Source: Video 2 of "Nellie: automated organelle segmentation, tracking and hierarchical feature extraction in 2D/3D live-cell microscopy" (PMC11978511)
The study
The authors present Nellie, software that segments organelles in live-cell fluorescence movies, places computed markers inside them, links the markers between adjacent frames, and interpolates motion to draw tracks for points within the organelles.

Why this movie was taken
It is one of a set of example movies covering different organelles and microscopes. It shows a cell with fluorescently labelled mitochondria (grey, bright on dark), filmed as a 2D timelapse on a spinning-disk confocal microscope. No treatment is mentioned. The cell line and mitochondrial label for this movie are not stated; the paper's own cultures are U2OS cells and primary human fibroblasts. The main panel is a close-up; the white-framed inset at upper right appears to show the same field at smaller size. Any lines drawn over the image should be software-computed tracks, not fluorescence; their colour code is not given. No clock or scale bar is visible in the frames checked, and the frame interval is not stated. The file has 92 frames but only about 13 distinct images, so many are repeats.

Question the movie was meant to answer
How do the labelled mitochondria move or change shape from frame to frame, and how do the computed tracks compare with what is visible?

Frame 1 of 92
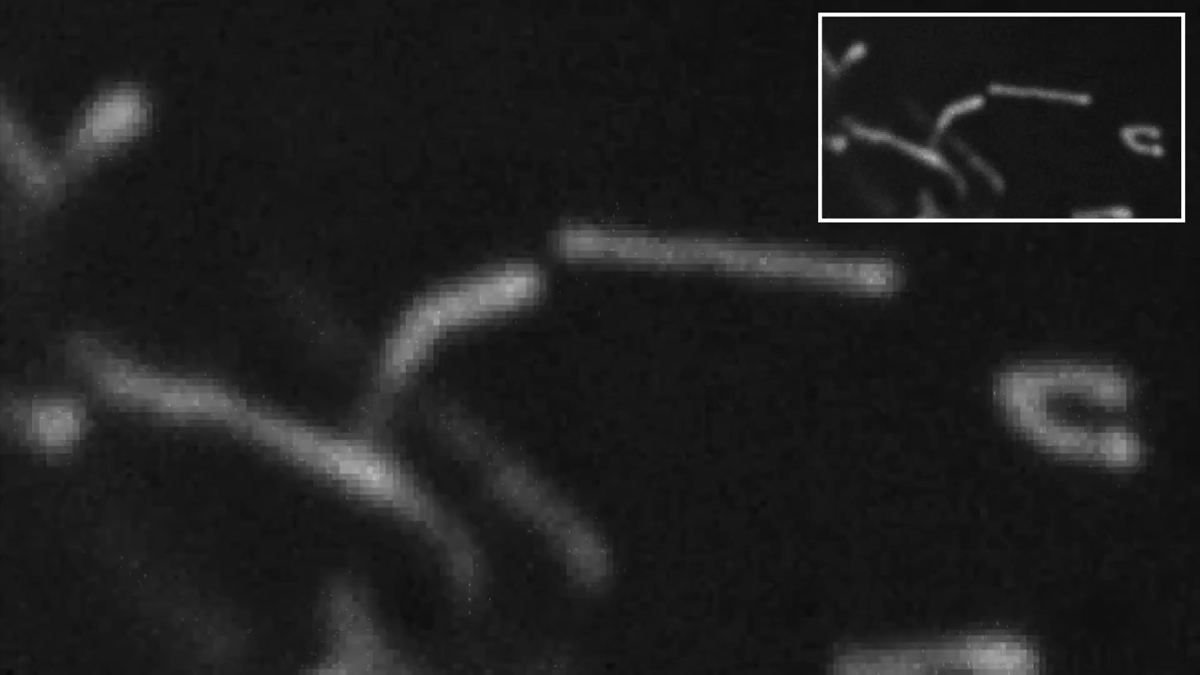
This cell keeps its mitochondria as separate tubules and short pieces here rather than one continuous net, probably because this is the thin, sparsely filled periphery. In mammalian cells generally, kinesin and dynein haul mitochondria along microtubules while actin and ER contacts hold or bend them. Drp1 constricts and cuts tubules, and mitofusins and OPA1 join outer and inner membranes, so length and connectivity reflect a running balance of transport, fission and fusion. The movie asks how these organelles move and deform, and whether computed tracks follow points within them; no tracks are drawn yet.

At this moment a straight mitochondrion lies almost tip to tip with a bent one, separated by a narrow dark gap. That could be a recent division, two ends meeting before fusion, or a bridge too thin or dim to resolve; one frame cannot decide. The bent tubule's other end fades as it nears a long tubule, which may be a branch junction or merely a crossing at different depths. The fainter neighbouring tubules probably lie partly out of the focal plane. An isolated mitochondrion is curled into an open C, showing how flexible these tubules are. None looks swollen or uniformly fragmented, so nothing suggests overt stress.

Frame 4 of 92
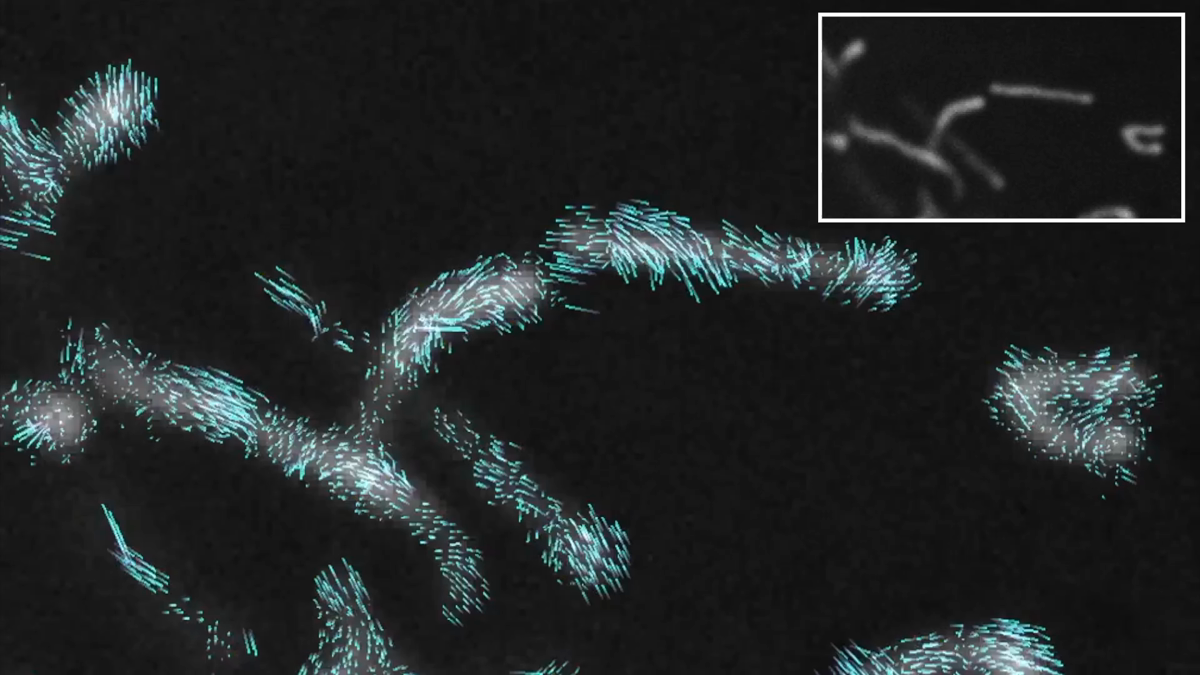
These mitochondria mostly shift and flex in place over this short step, with no clear fission or fusion. In the uncovered inset, the straight and bent mitochondria stay separated by their narrow gap, with the straight one displaced by only about a hundredth of its length and keeping its angle. The mitochondrion at the lower edge looks more arched, and the C-shaped one's two arms now look more even. Small bends like these probably reflect uneven forces along a flexible tubule, from motors, tethers or the cytoskeleton itself; in frog melanocytes, microtubules pass their own jitter on to mitochondria while actin restrains them [PMC10008531]. Focal shifts could also contribute. The straight mitochondrion's far tip, brighter than its body at the start, has dimmed to match it, so its contents may have shifted or the tip may have tilted slightly out of focus.

The newly drawn tracks vary in length and angle within single mitochondria: in the straight one, many near the gap end cross it obliquely and are several times longer than the step it took, whereas those at the far tip are shorter. So little displacement or bending is visible that these long lines probably reflect mismatched points along a nearly featureless tubule. The lines carry no readable direction, and some spill past the edges or fill the C's dark centre, so they are estimates of motion, not membrane paths.

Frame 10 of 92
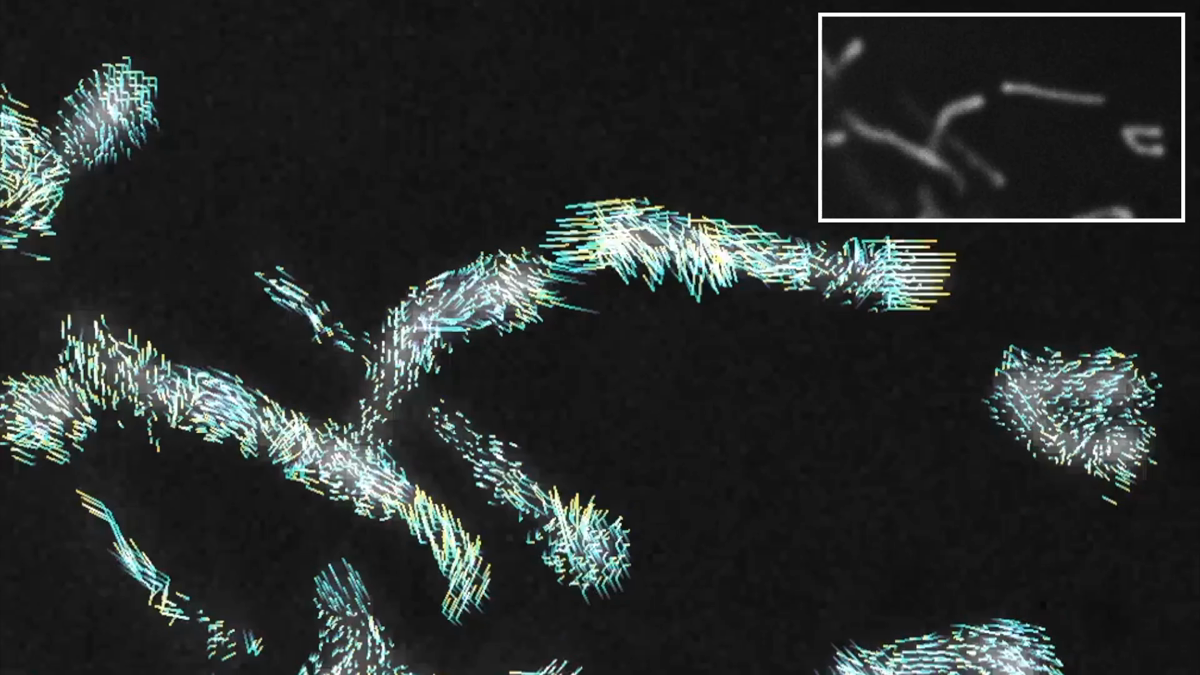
The straight mitochondrion now slides lengthwise away from its bent neighbour. In the inset both of its ends advance by about a tenth of its length while that length stays the same, so the dark gap roughly doubles. The bent tubule's tip and the C-shaped mitochondrion hardly move, which argues against stage drift. This makes a firm bridge between the two tips unlikely, and they are not closing toward fusion. An earlier division is still possible, but no cut is seen here.

Moving end-on without stretching suggests motors pulling the organelle along a microtubule aligned with it. Kinesin or dynein could do this, since the microtubule's polarity is unknown. Release of a tether, a ride on a sliding microtubule or cytoplasmic flow is also possible. As the run begins, the trailing end becomes the brighter one, by roughly a third; contents may be gathering there, or the organelle may be tilting through the focal plane.

The long, parallel new tracks at the leading tip match this slide in direction and end near the new tip, whereas the oblique ones farther back fit it less well. Elsewhere, the long tubule straightens and its curved tail flexes. The round body near its far end shifts by about a third of the run, in a different direction, so the long end-on move belongs to one organelle, although smaller shifts occur around it.

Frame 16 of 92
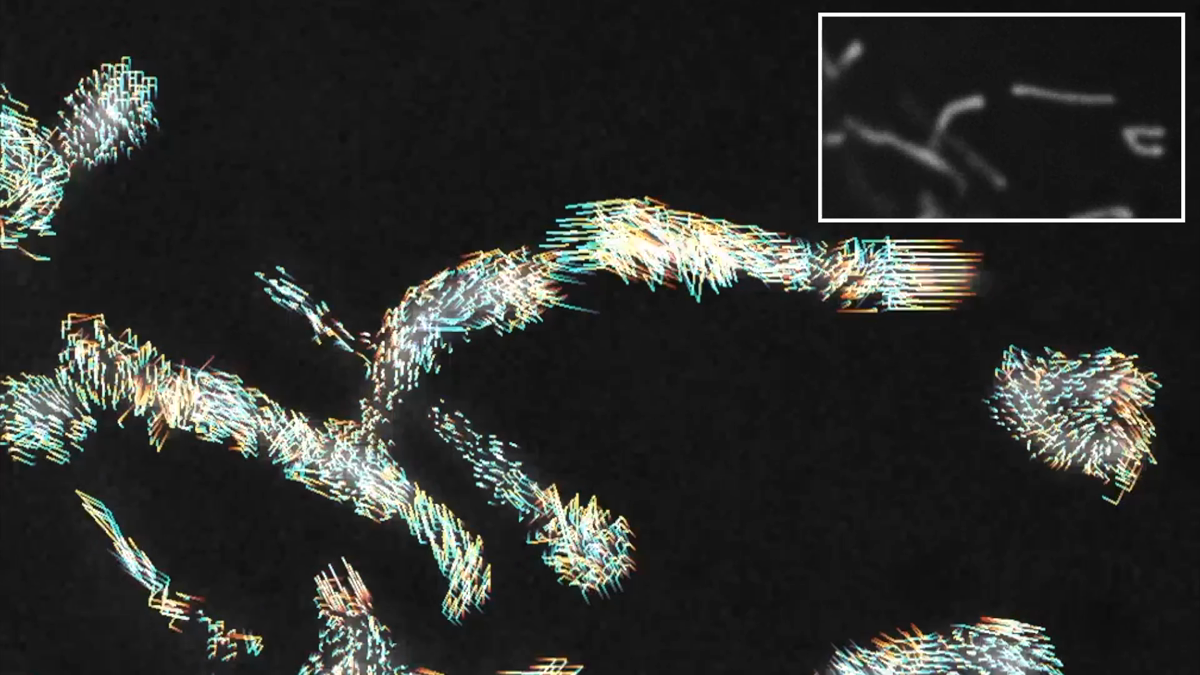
The straight mitochondrion keeps travelling end-on, in the same direction and by a step about as large as the last one. In the inset both ends advance together and its length holds, so the gap to the bent tubule widens by roughly another half while the bent tip stays put. Two large steps along one line look more like a motor-driven run on a microtubule than random jostling, which would tend to reverse, though two steps are thin evidence. The C-shaped mitochondrion ahead is not carried along, which weakens bulk cytoplasmic flow as the cause. A single tether release followed by recoil also fits less well, since recoil should slow, provided the images are evenly spaced. The organelle also bows gently along its middle while it moves, so it may be following a slightly curved path or meeting resistance. Its trailing end stays the brighter one.

The newest tracks extend the parallel lines at the leading tip, agreeing with this run. Older tracks still span the gap the organelle has vacated, so they record past positions, not a membrane bridge.

The long tubule is slightly wavier again, and many of its new tracks run crosswise, consistent with flexing in place. No fission or fusion is visible.

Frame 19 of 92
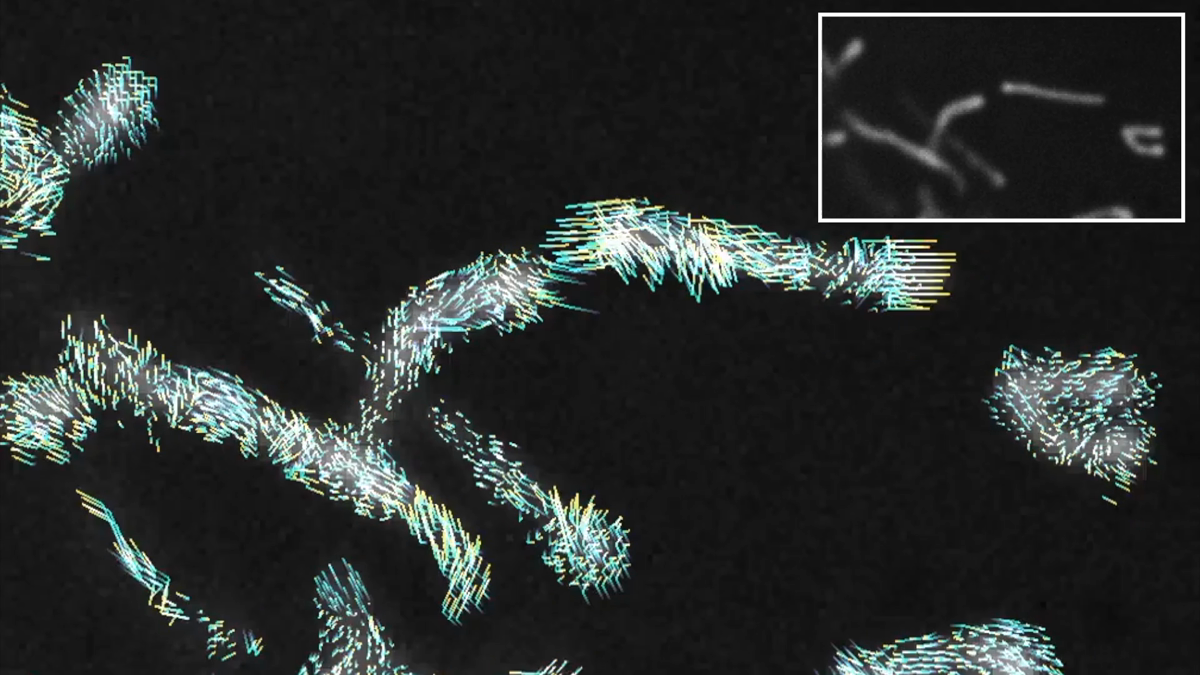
The straight mitochondrion appears to back up by about one step, end-on and without changing length, so its gap to the bent tubule narrows again, but this is the movie replaying an earlier image rather than the organelle reversing. Every mitochondrion in the field returns at once to its frame 10 outline, including the long tubule, which loses its extra waviness; independent organelles would not retrace their steps together so exactly. The tracks agree: the most recently added segments are gone everywhere, while the older ones remain in the same places. A true reversal should have added segments doubling back along the leading tip's parallel lines, not erased their ends.

Mitochondria in other cells do reverse direction, when kinesin and dynein trade dominance or the organelle switches microtubules, so the movement alone would be plausible. Here it should not count as a motor switch, as renewed approach toward fusion, or as evidence against the directed run. No fission or fusion is visible.

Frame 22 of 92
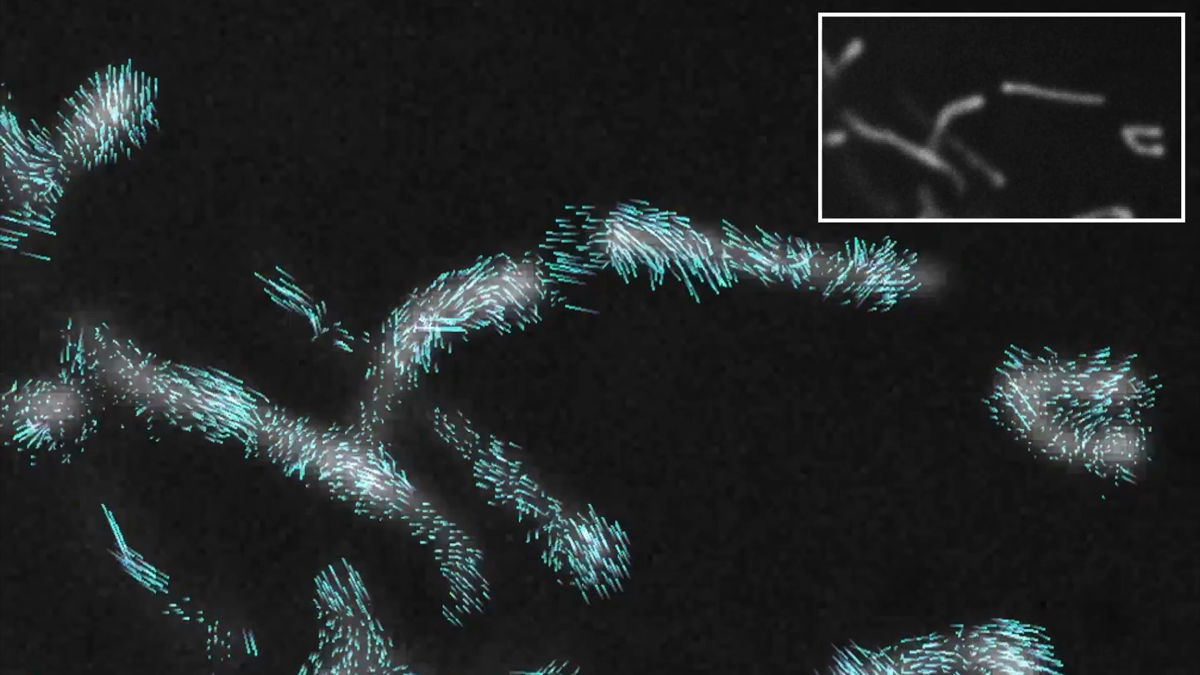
The mitochondria do not visibly move or change shape over this interval. In the inset, the straight mitochondrion keeps its position, length and gap to the bent tubule, and the long tubule and C-shaped mitochondrion hold their outlines. Only the computed tracks change, again losing their newer segments everywhere, which supports a rewinding display over a motor reversal. This is therefore not evidence of a biological pause either.

With fewer lines drawn, the straight mitochondrion's leading tip stands clear ahead of the remaining tracks, while tracks at its rear still cross the dark gap. That offset fits the end-on advance seen earlier: the remaining lines probably describe the first small step, and the organelle has since moved on. The bent tubule's bright rounded tip ends at the gap with no visible membrane bridge, though a very thin link could escape detection. The parallel lines that have gone had ended close to this tip, within its blurred edge, so they describe how it reached this position rather than a later one.

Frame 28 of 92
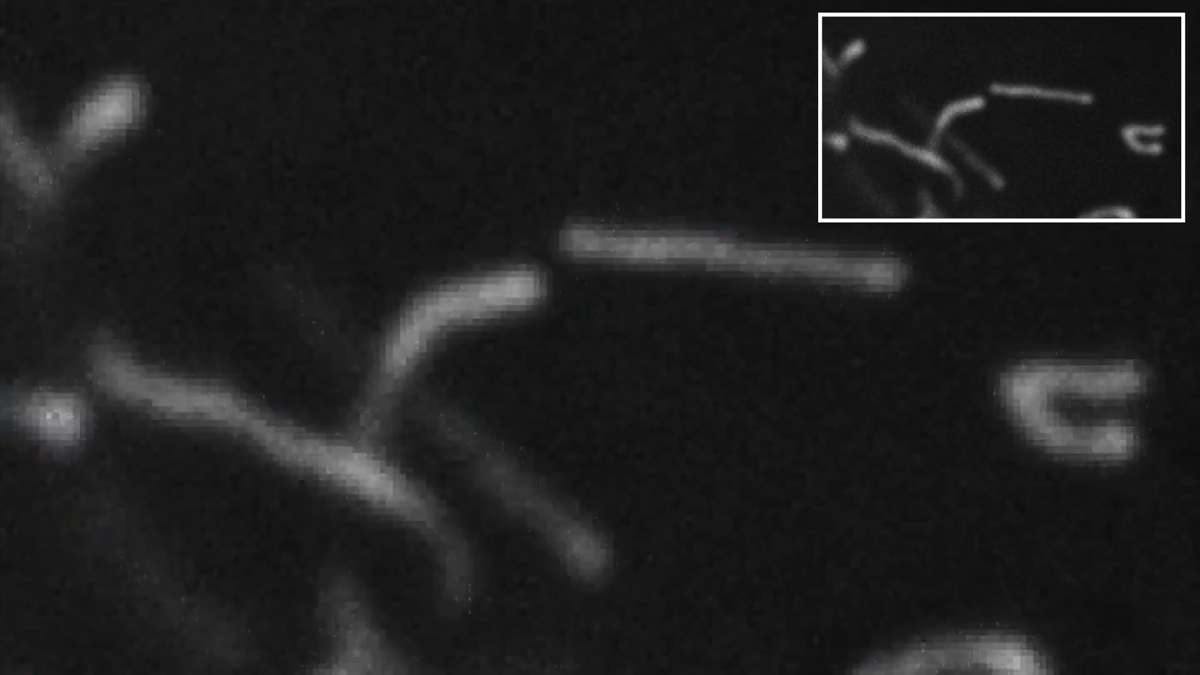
The straight mitochondrion is back beside the bent one, at its frame 4 position and unchanged in length, but this is the movie stepping backward through its images rather than the organelle being hauled back. It shifts back while the tracks stay the same, then every track vanishes without it moving again, whereas real retrograde transport should have added new segments. The arched lower-edge mitochondrion and the C's even arms also match frame 4, so the display has not yet reached its opening image. The only transport supported so far is still the run away from the gap.

The bare view helps interpret the tracks. The straight mitochondrion's rear end now fills much of the space where tracks seemed to cross the widened gap, so those lines marked where the organelle had been, not a link to its neighbour. The bent tubule ends bluntly, with dark cytoplasm beyond.

A faint streak on the far side of the bent tubule's dim base roughly lines up with the dim tubule on the near side. They are possibly one mitochondrion passing at another depth, which would cross the bent tubule's base. The base itself dims but stays above background down to the long tubule, so whether those two join or overlap remains open.

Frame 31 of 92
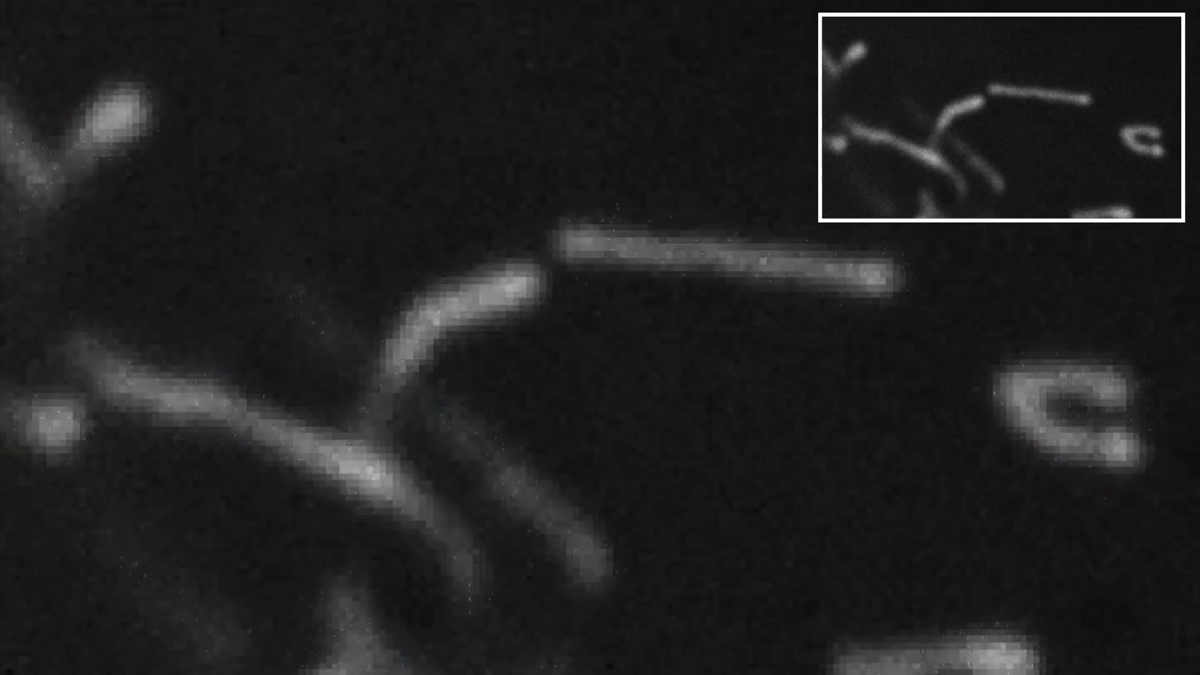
The mitochondria are flexing individually, but this interval shows that flexing backward, as the movie steps back to its opening image. The C-shaped mitochondrion's upper arm is now shorter and its lower arm slightly longer, the one at the lower edge is flatter, and the straight one's far tip is bright again, undoing the changes noted at frame 4.

Read forward, the C's arms shift unequally while its bend stays put, suggesting local pulling or sliding around a curved path; tilting through the focal plane could also change their apparent lengths. The lower-edge organelle buckles into an arch, and the long tubule becomes slightly wavier as its far tip seems to draw in, consistent with mild compression or slackening. The straight mitochondrion moves by only about a hundredth of its length, with its gap barely changed, so its later run is much larger than this early shift. Neighbours moving in different directions argue against stage drift alone. No fission or fusion is visible.

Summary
This cell keeps its mitochondria as mostly separate tubules. In mammalian cells generally, motors on microtubules move such tubules while tethers hold or bend them, and fission and fusion set their length. The main event is one straight mitochondrion sliding end-on away from a bent neighbour. At frame 1 a narrow gap separates their tips, and by frame 4 it has barely shifted. By frames 10 and 16 it has advanced twice, each time by about a tenth of its length, so the gap roughly doubles and then grows by about another half, with the length constant and the bent tip in place. This is probably a motor-driven run along a microtubule, although a ride on a moving microtubule is not excluded. The other mitochondria flex or shift locally: the C's arms change relative length, the lower-edge organelle arches, the long tubule alternates between wavier and straighter, and a round body beside it moves about a third as far as one step of the run.

The file holds only four different views of the cell, seen at frames 1, 4, 10 and 16. Frames 19 to 31 replay them backward, and the same forward-and-back cycle repeats to the end. The apparent return is therefore not a reversal. I saw no fission, fusion or overt swelling in those four views.

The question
The movie answers this partly. Frames 1, 10 and 16 clearly show one mitochondrion translating lengthwise while its neighbours mainly bend in place. The parallel tracks at its leading tip agree with that slide (frames 10 and 16) and end near the tip. Farther back they do not: already at frame 4, when the organelle has moved only about a hundredth of its length, many oblique tracks cross it and are several times longer than that step, so they are probably mismatches along a nearly featureless tubule. Other tracks lie crosswise in flexing tubules, which is plausible but hard to check, and some spill past edges or fill the C's open centre. Frame 22, with fewer tracks, shows them lagging the leading tip and spanning the vacated gap, so they record motion, not membrane. With three steps and no time interval, scale or colour key, speed cannot be measured, and accuracy can only be judged against visible outlines.

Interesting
1. The straight mitochondrion leaves a blunt-ended, nearly stationary partner. They could be sisters from an earlier division, or partners after a brief fusion (fusion followed by fission is seen in HeLa cells and fibroblasts [PMC3359327]), one captured by motors and the other anchored. Confidence in the slide is high, but in shared origin low. Test by imaging earlier with Drp1 and microtubule labels, then depolymerizing microtubules acutely.

2. The moving mitochondrion's bright end switches. Its leading tip is the brighter end at frame 1, the ends are even at frame 4, and the trailing end is clearly brighter at frames 10 and 16, when the run is under way. Contents may be gathering at the rear, or the organelle may be tilting out of focus. Confidence in the change is high, because the inset shows it without tracks, but in its cause low. Test with fast 3D imaging of matrix and outer-membrane labels.

3. The C-shaped mitochondrion keeps its bend while its arms change relative length: the upper arm lengthens by frame 4, the lower reaches farther at frame 10, and they are nearly even at frame 16. It may be held around an obstacle or ER contact while its ends are pulled. Confidence is moderate for the shape change and low for tethering. Test with 3D imaging of ER, actin and microtubules, and by perturbing each.

